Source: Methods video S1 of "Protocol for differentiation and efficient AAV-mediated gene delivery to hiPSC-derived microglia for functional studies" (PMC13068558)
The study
The authors describe how to differentiate human induced pluripotent stem cells into microglia, deliver genes to them with an adeno-associated virus (AAV-cMG capsid), and record calcium activity in the living cells.

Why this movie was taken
It is an example recording for the calcium imaging section. Microglia in monoculture on a glass coverslip express the calcium sensor GCaMP8s (green, brighter when calcium rises), excited at 470 nm on a widefield microscope. In the protocol, cells are perfused with artificial cerebrospinal fluid at 34°C and ATP is washed in through the bath (100 µM final). A "+ ATP" label is absent in the first frame and present in the last. The paper notes that cells lacking the sensor can show granular, typically perinuclear autofluorescence that does not report calcium. Single panel, played at 30× speed; the protocol suggests 5 or 10 Hz acquisition, but this movie's exact interval is not given and no clock is printed. Scale bar 20 µm.

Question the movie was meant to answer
Do GCaMP8s fluorescence and cell shape differ before and during ATP exposure, and if so, when and where in the cells?

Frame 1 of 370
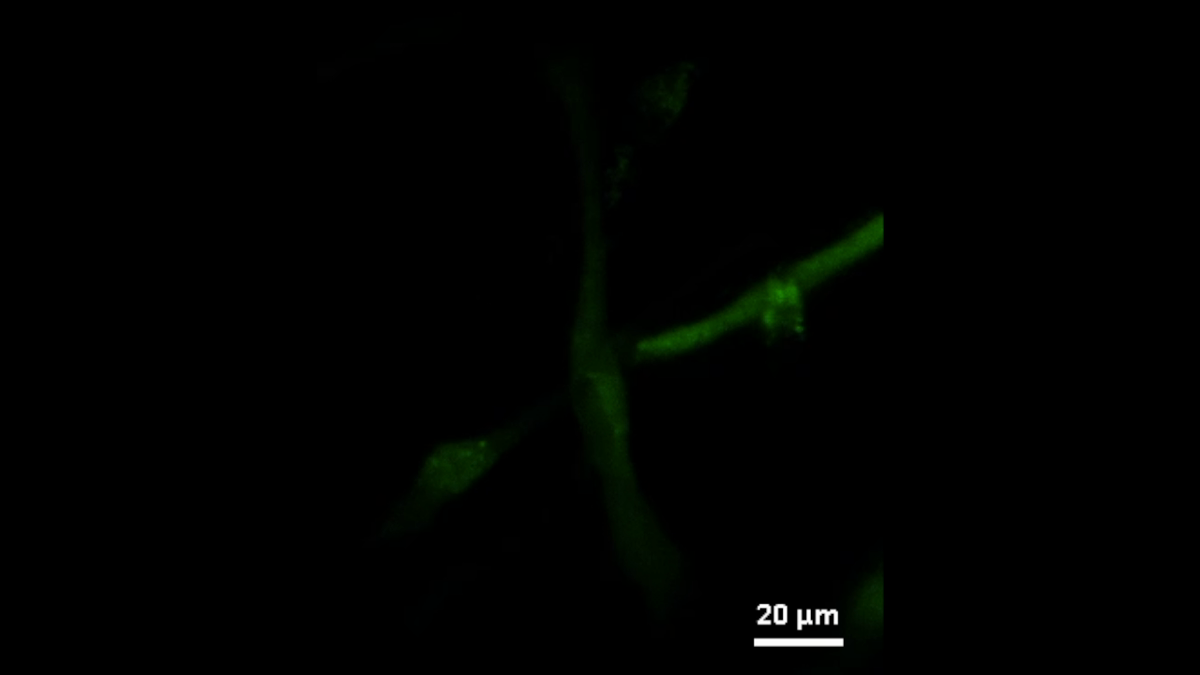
Microglia, the brain's resident immune cells, use extracellular ATP as a sign of nearby damage, and this monoculture of human iPSC-derived microglia is about to receive it through the bath. At rest, pumps keep cytosolic calcium near 100 nM, against a full endoplasmic reticulum and millimolar calcium outside. In other microglia preparations, ATP opens P2X channels that admit calcium, while it and its breakdown products activate P2Y receptors, which can release stored calcium through phospholipase C and IP3. The same receptors can steer processes and membrane ruffling, so calcium and shape may both respond. GCaMP8s reports the calcium part.

The cells are now in the baseline state, with no ATP label. An elongated cell, tapering into long processes from a wider middle, is dim and fairly even, as expected for cytosolic sensor at low calcium. A neighbour's process ends bluntly beside that cell's middle and is brighter; it may hold more sensor or have higher resting calcium, and one frame cannot separate these. The speckled cluster along that process, and the granular cell bodies nearby, are probably at least partly autofluorescent granules, so their brightness should not be read as calcium. Changes from each cell's own baseline will be the informative measure.

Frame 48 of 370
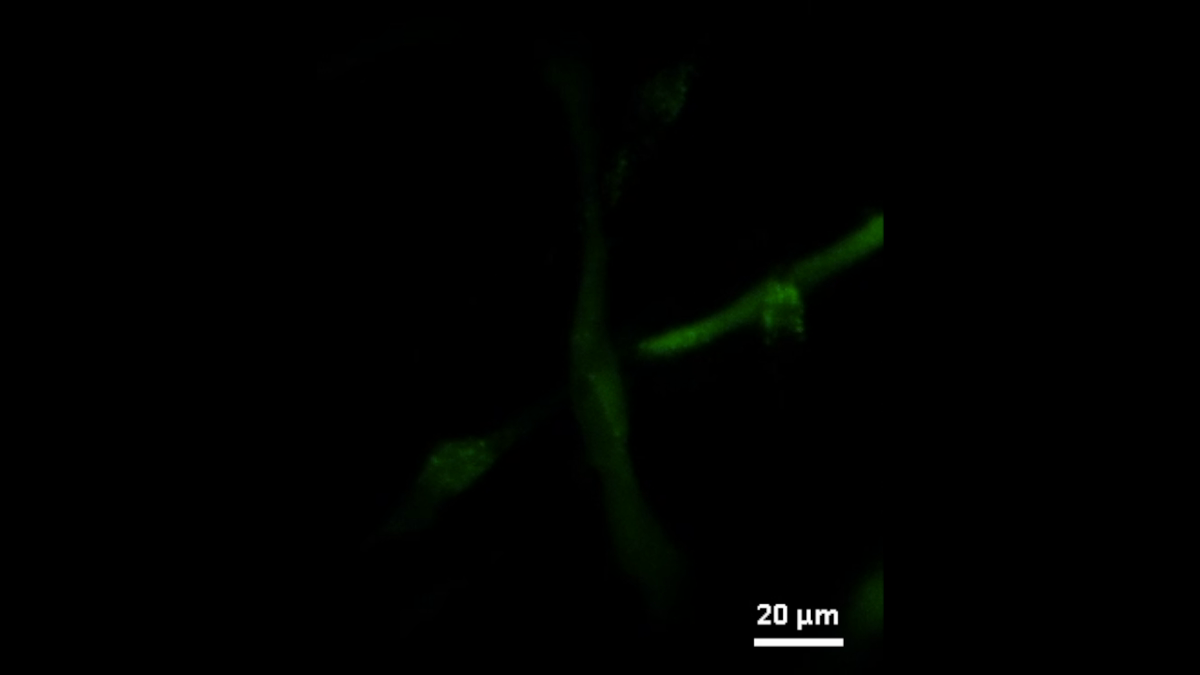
The microglia remain in their resting state, with no ATP label yet, and none shows a cell-wide calcium rise. The elongated cell stays dim and keeps its shape, so its pumps and leaks are probably near balance.

The brighter process is less uniform. Its stretch beyond the granular cluster loses about a quarter of its brightness in a short step around mid-interval and then holds steady, while the last 15–20 µm near the blunt end brightens modestly by the end. Opposite changes within one process argue against a lamp fluctuation or bleaching alone. A small local calcium rise at the end could do this, since buffers and pumps limit how far calcium spreads. A shift of cytoplasm toward the end is equally plausible: a thicker segment holds more sensor in the widefield light path, without any calcium change. The tip also draws back by about 1 µm.

The cluster keeps its pattern and fades by about a tenth, as do the granules of a neighbouring cell, which fits slowly bleaching autofluorescence. The drift within the process is what an ATP response will have to exceed.

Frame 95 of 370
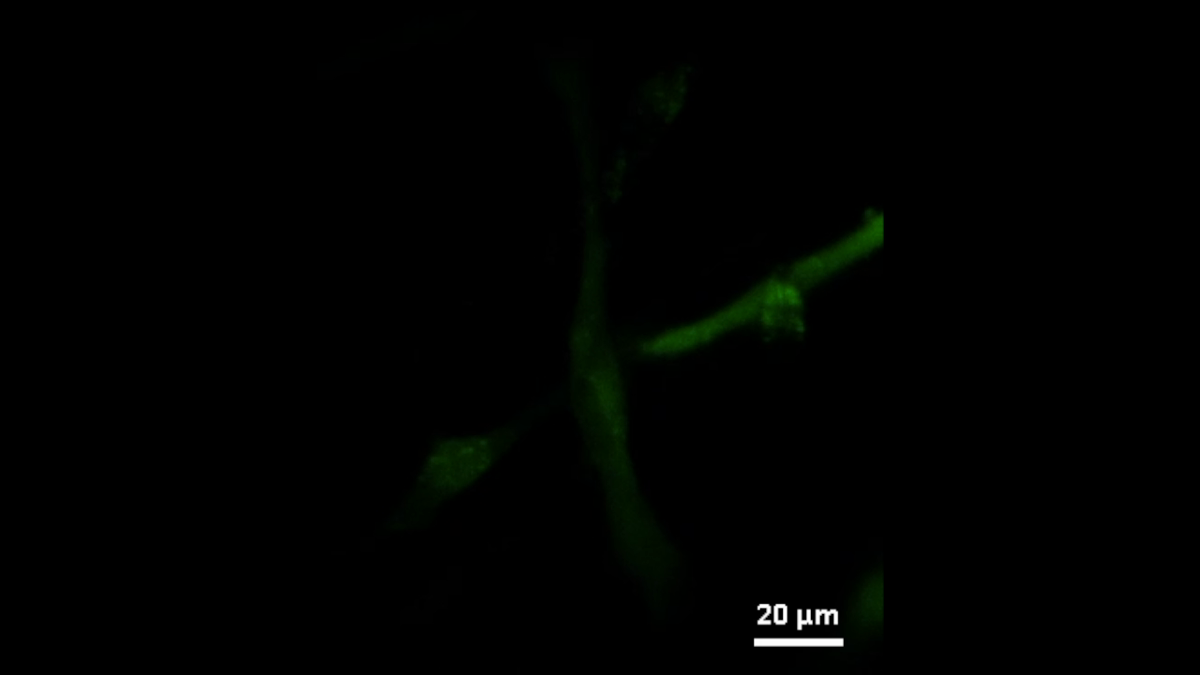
The microglia are still unstimulated, with no ATP label, yet the brighter process keeps changing. The segment near the blunt end first loses about a fifth of its brightness while the stretch beyond the granular cluster begins to recover. Around three-quarters of the way through, the end segment brightens again for a short time while the far stretch also stays up, and then it fades. The early opposite changes fit cytoplasm shifting along the process, but the later joint brightening does not, so a slow spontaneous calcium fluctuation is at least as likely. The tip draws back slightly, by less than 1 µm.

Farther along the same process, at the edge of the view, a small knob emerges from its side early in the interval and persists. It is probably an actin-driven ruffle or short protrusion, although a granule or neighbouring structure moving into view is possible. Microglia in brain tissue also move their processes without added ATP, so such motion is part of the baseline here. The elongated cell shows neither a calcium rise nor a clear shape change.

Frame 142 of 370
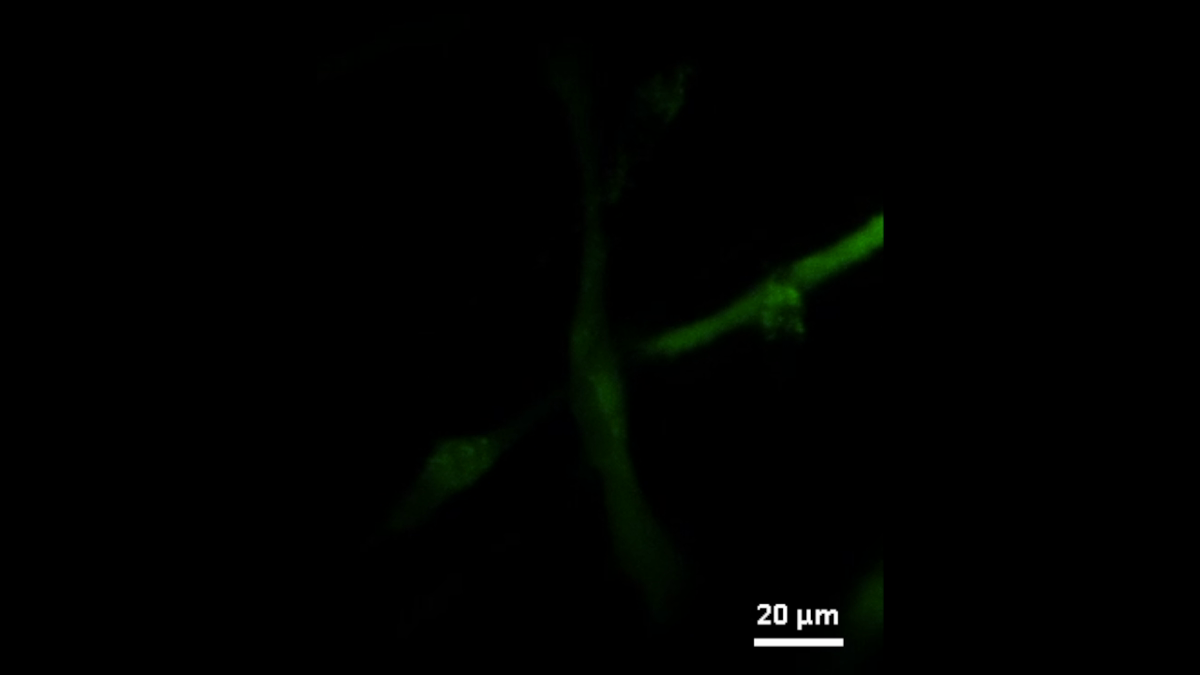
The microglia remain at baseline, with no ATP label, but the brighter process changes again. Its stretch beyond the granular cluster stays near its starting level, then from about the middle of the interval brightens roughly one and a half times. The segment toward the tip dips and recovers but shows no matching loss, so exchange of cytoplasm within the visible process cannot explain this. A slow, spontaneous calcium rise could, as could cytoplasm arriving from the part of the cell out of view. The elongated cell stays dim, so neither brighter illumination nor a field-wide calcium response is likely.

The side knob shrinks and is gone by the end, which fits a transient ruffle being reabsorbed. The blunt tip fades and draws back by roughly another 2 µm, probably as its actin and adhesions turn over. Granules in neighbouring cells also soften, so slight focus drift may exaggerate both losses. Such unprompted activity must be separated from any later ATP effect.

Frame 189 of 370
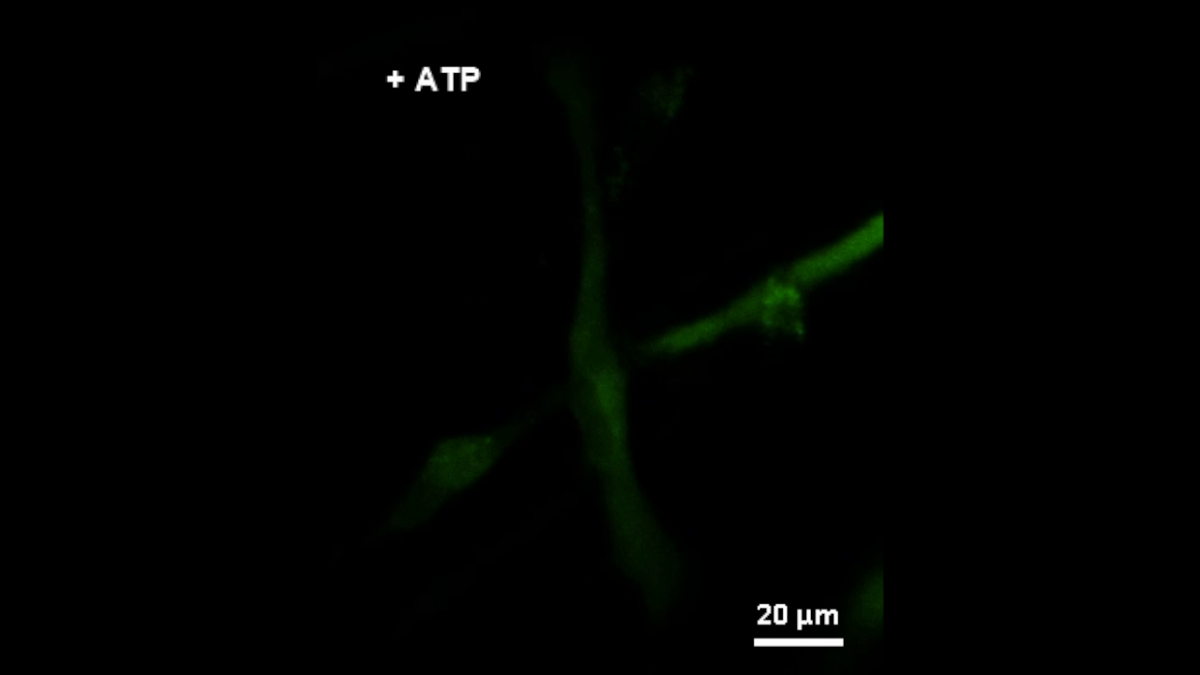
The elongated microglia begins to answer ATP. The label appears a little before the middle of this interval, and soon afterwards the whole cell starts to brighten slowly: by the end its middle is about 20% above baseline and its dimmer processes proportionally more. Two other cells in view stay level, and the rise appears in every part of the cell at once, so brighter illumination or cytoplasm moving from one part to another would not explain it. A rise in cytosolic calcium is the likely cause. P2X channels open within milliseconds and P2Y receptors usually release stored calcium within seconds, so the gentle slope may reflect ATP still washing in and mixing up to its final dose. The cell keeps its shape.

The brighter process does not join in. Its stretch beyond the granular cluster loses a little of its earlier brightening, and the segment toward the tip becomes slightly thinner and dimmer. Because this fading starts before the label, it is probably continued spontaneous drift, either calcium settling or cytoplasm redistributing. The cluster keeps its speckles, as autofluorescent granules would.

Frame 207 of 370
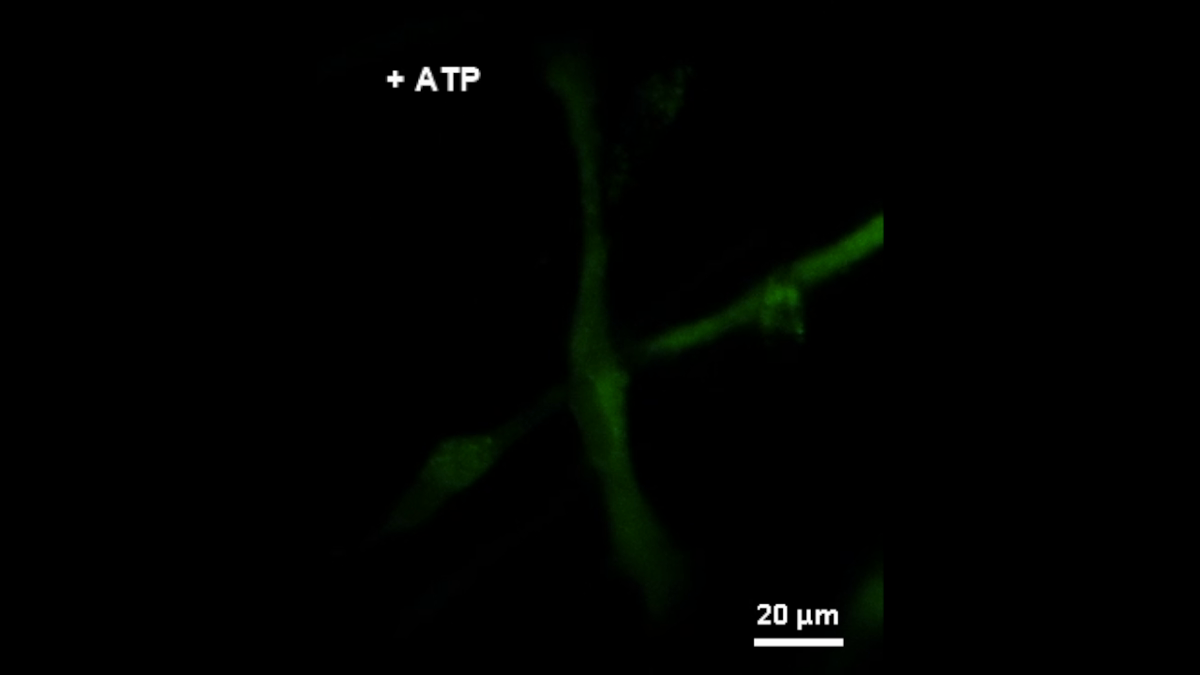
The elongated microglia is now in a cell-wide calcium rise. Its middle reaches about one and a half times baseline, its lower process brightens alongside, and its upper process, which was very dim, at least doubles. The upper process reaches the halfway point of its rise slightly before the middle and the lower process, which could mean the signal starts in the upper process, though its faint signal makes that order uncertain. Other cells in the field stay level. Summed over the whole cell the light increases by more than half, so cytoplasm moving within the cell cannot account for it.

On this rising calcium the cell makes its first shape change. A small shoulder grows from its wide middle, on the side facing the neighbour's blunt process, beginning around the early middle of the interval and distinct by the end. Actin assembly pushing out a ruffle would explain it. P2Y12 can drive this through PI3-kinase and Rac (PMC7915979), and the calcium rise may help, but the movie does not separate these routes. The baseline side knob shows that such bulges also form unprompted.

The neighbour's process stays slightly thinner toward its tip and its fluorescence does not rise. Its granular cluster looks smoother, probably in part from slight defocus.

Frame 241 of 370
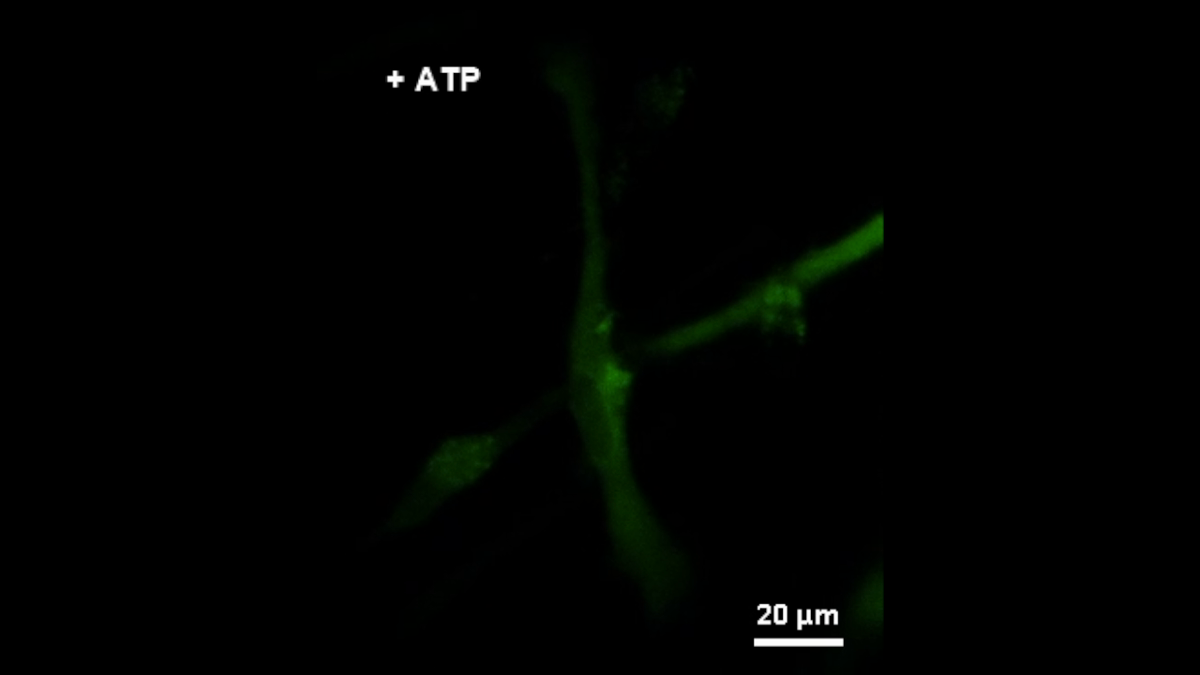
The elongated microglia reaches the peak of its cell-wide calcium rise and starts to ruffle at a second site. About halfway through, its middle is about 1.7 times baseline and the cell as a whole nearly twice as bright; the middle then begins to decline while the processes stay up. The slow, smooth shape of this rise fits sustained receptor stimulation better than a single brief release, although pump and store activity cannot be read from it.

The first shoulder persists and sharpens into a brighter, angular bulge. Around the peak, a second small, spiky fold appears about 12 µm along the same edge, so the two flank the neighbour's blunt tip. Persistence plus a second site, both during the calcium response, makes an ATP effect more likely than it was for the shoulder alone. Because bath ATP should reach the whole cell, the clustering probably reflects local polarity in Rac-driven actin assembly or a cue from the contact region. The folds keep brightening while the cytoplasm below the shoulder fades from its peak, so they probably also hold more sensor in thicker, folded membrane.

The neighbour's process ends slightly dimmer near its tip, so it shows no calcium response.

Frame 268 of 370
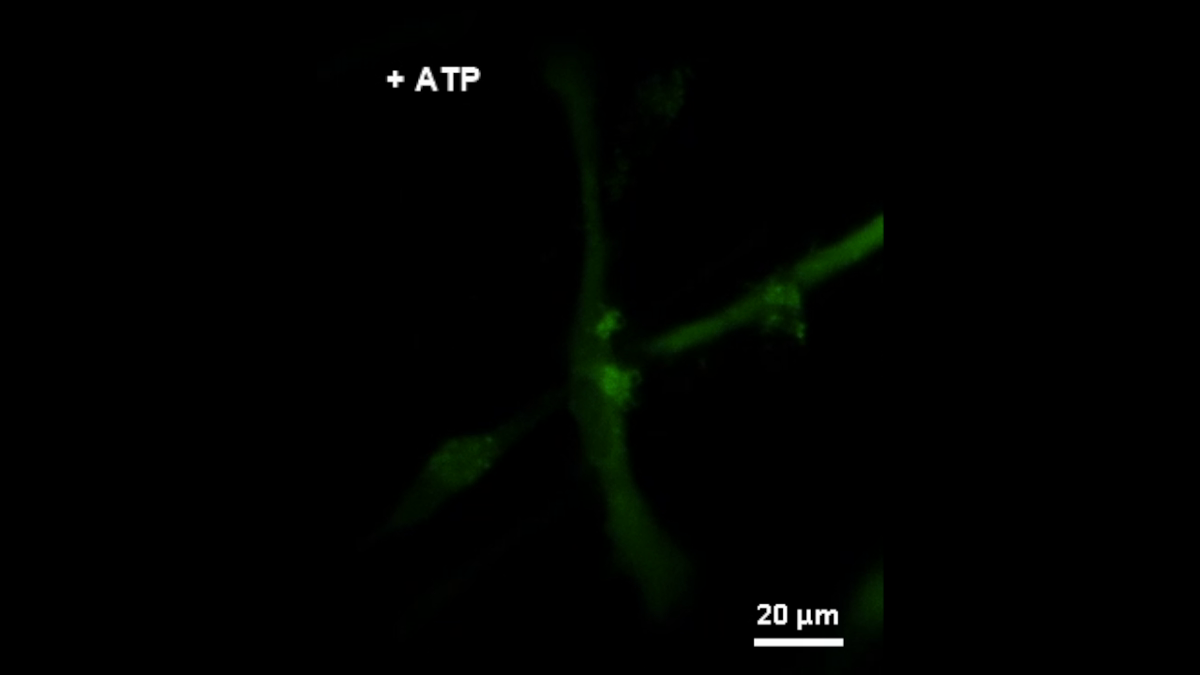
The elongated microglia is slowly clearing its calcium rise while building its two ruffles into larger, folded protrusions. Its middle falls from about one and a half to about one and a third times baseline, but its lower process stays near its maximum, so recovery is not uniform along the cell. The second, spiky fold thickens into a rounded, lobed ruffle by mid-interval. The first shoulder broadens and frays, and late on it bears a curled rim about 2 µm across with a dark centre. Branched actin pushing membrane up until it folds over would produce such a rim. It could be an early macropinocytic cup; in other microglia, P2Y4 receptors regulate fluid uptake (PMC7290360), but no closed vesicle is seen here.

The folds gain brightness as the cell body dims, so their extra signal does not follow the cell's calcium and probably reflects cytoplasm gathered in thicker membrane, though local calcium entry remains possible. Continued growth at both sites, larger than the brief baseline knob, strengthens the case for an ATP effect.

The neighbour begins to remodel too: from about mid-interval, a fine, hair-like protrusion rises from its process beyond the granular cluster. Its brightness near the tip rises modestly at the end while the far stretch fades, within its earlier drift, so it gives no clear calcium response.

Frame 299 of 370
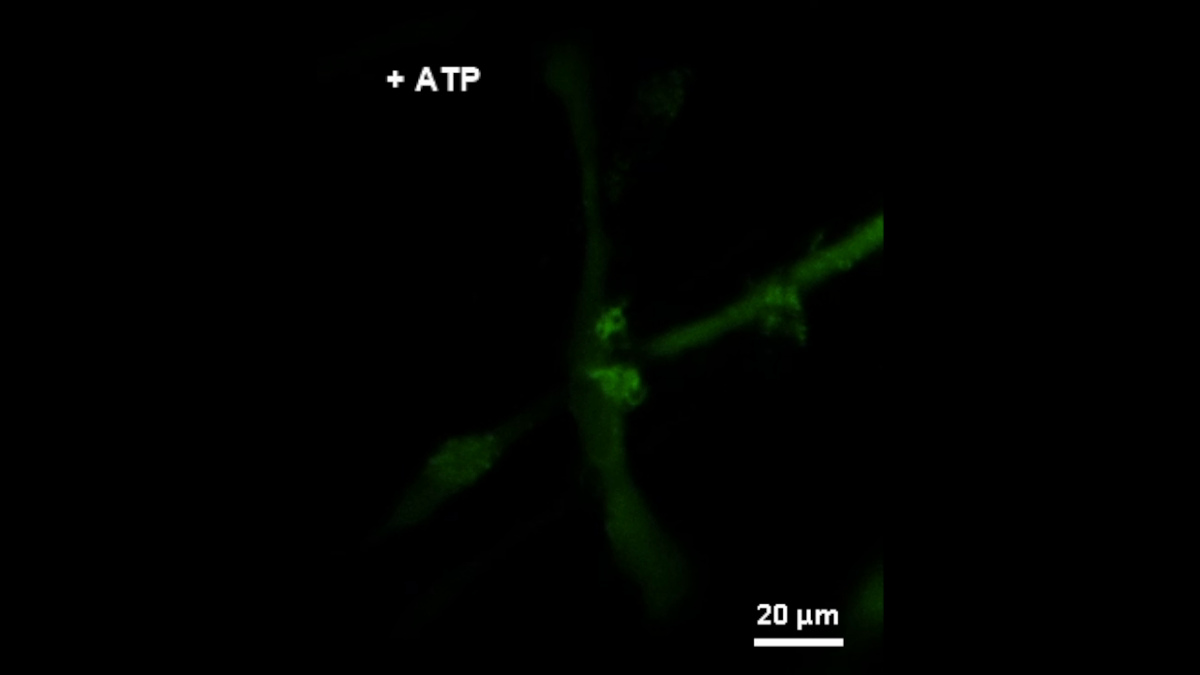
The elongated microglia folds its ruffles into cup-like structures while its calcium rise continues to subside; its middle is now only slightly above baseline, though its lower process is still clearly brighter than before ATP. On the first ruffle, the curled rim becomes a clear ring, whose dark centre later grows less distinct, while a larger, thinner loop about 4 µm across curves out beside it. A sharp ridge also extends inward over the cell body. The second ruffle develops its own ring around a dark hole and a thin spike. Cytosolic sensor would outline fluid-filled cups this way, strengthening the macropinocytosis idea, but without a fluid tracer these could be open folds, collapsing cups or sealed vesicles. That the folds elaborate as calcium falls suggests the actin machinery, once engaged, does not need peak calcium to keep working.

The neighbour's hair-like protrusion lengthens, and late in the interval a small looped bulge roughens the opposite edge of its process, both probably actin-driven. Remodelling in a second cell makes a shared ATP signal more likely and a purely local contact cue less so. This process does not brighten, so it remodels without a detectable calcium rise of its own.

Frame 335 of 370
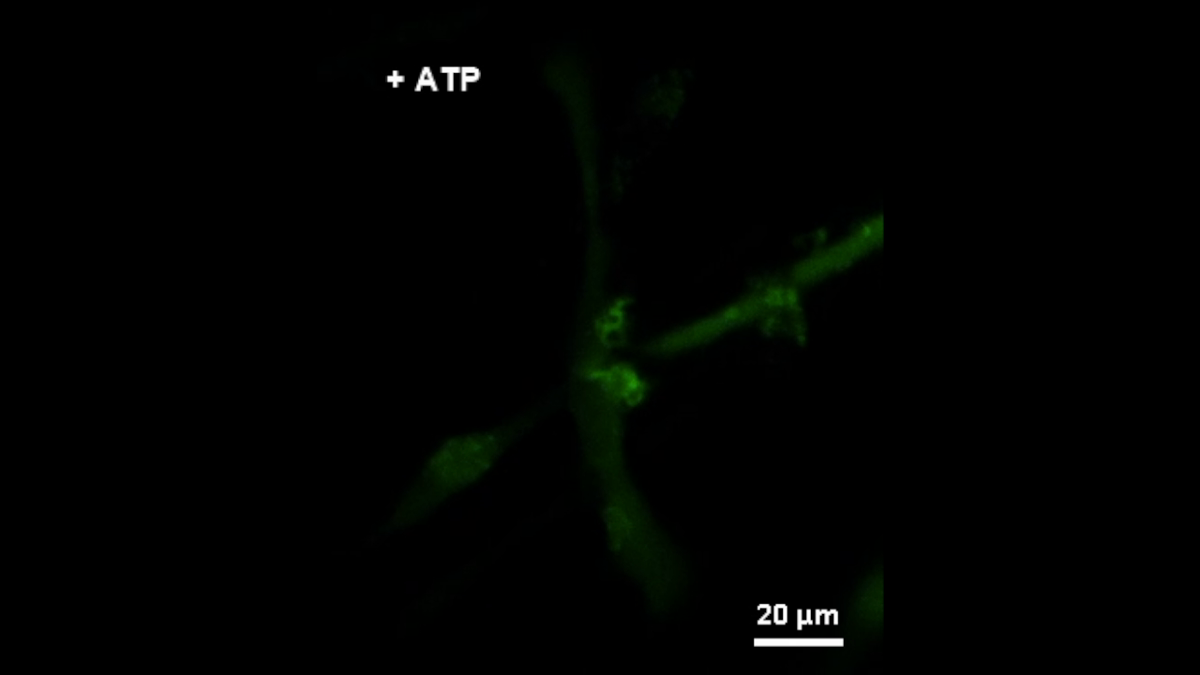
The elongated microglia extends its remodelling to a third site just as its middle completes its return to baseline brightness; the lower process is still somewhat brighter than before ATP. From about mid-interval, a small, brighter-edged fold spreads from the edge of its lower process, roughly 30 µm from the first ruffle and far from the neighbour's tip. This weakens the earlier idea that a contact cue sets the sites, and fits bath-wide ATP acting wherever the cortex can assemble actin. A new fold starting this late also shows that ruffle initiation outlasts most of the calcium rise.

On the first ruffle, the thin loop draws in and thickens into a compact ring, as a closing or collapsing cup would. The second ruffle's closed ring opens into S-shaped folds with a longer spike, so that ring was probably an open fold and not a sealed vesicle.

The neighbour's hair-like protrusion becomes a knobbed, curled one, and small bright spots appear along its process. These could be new surface folds, granules or local calcium rises, but the process as a whole does not brighten.

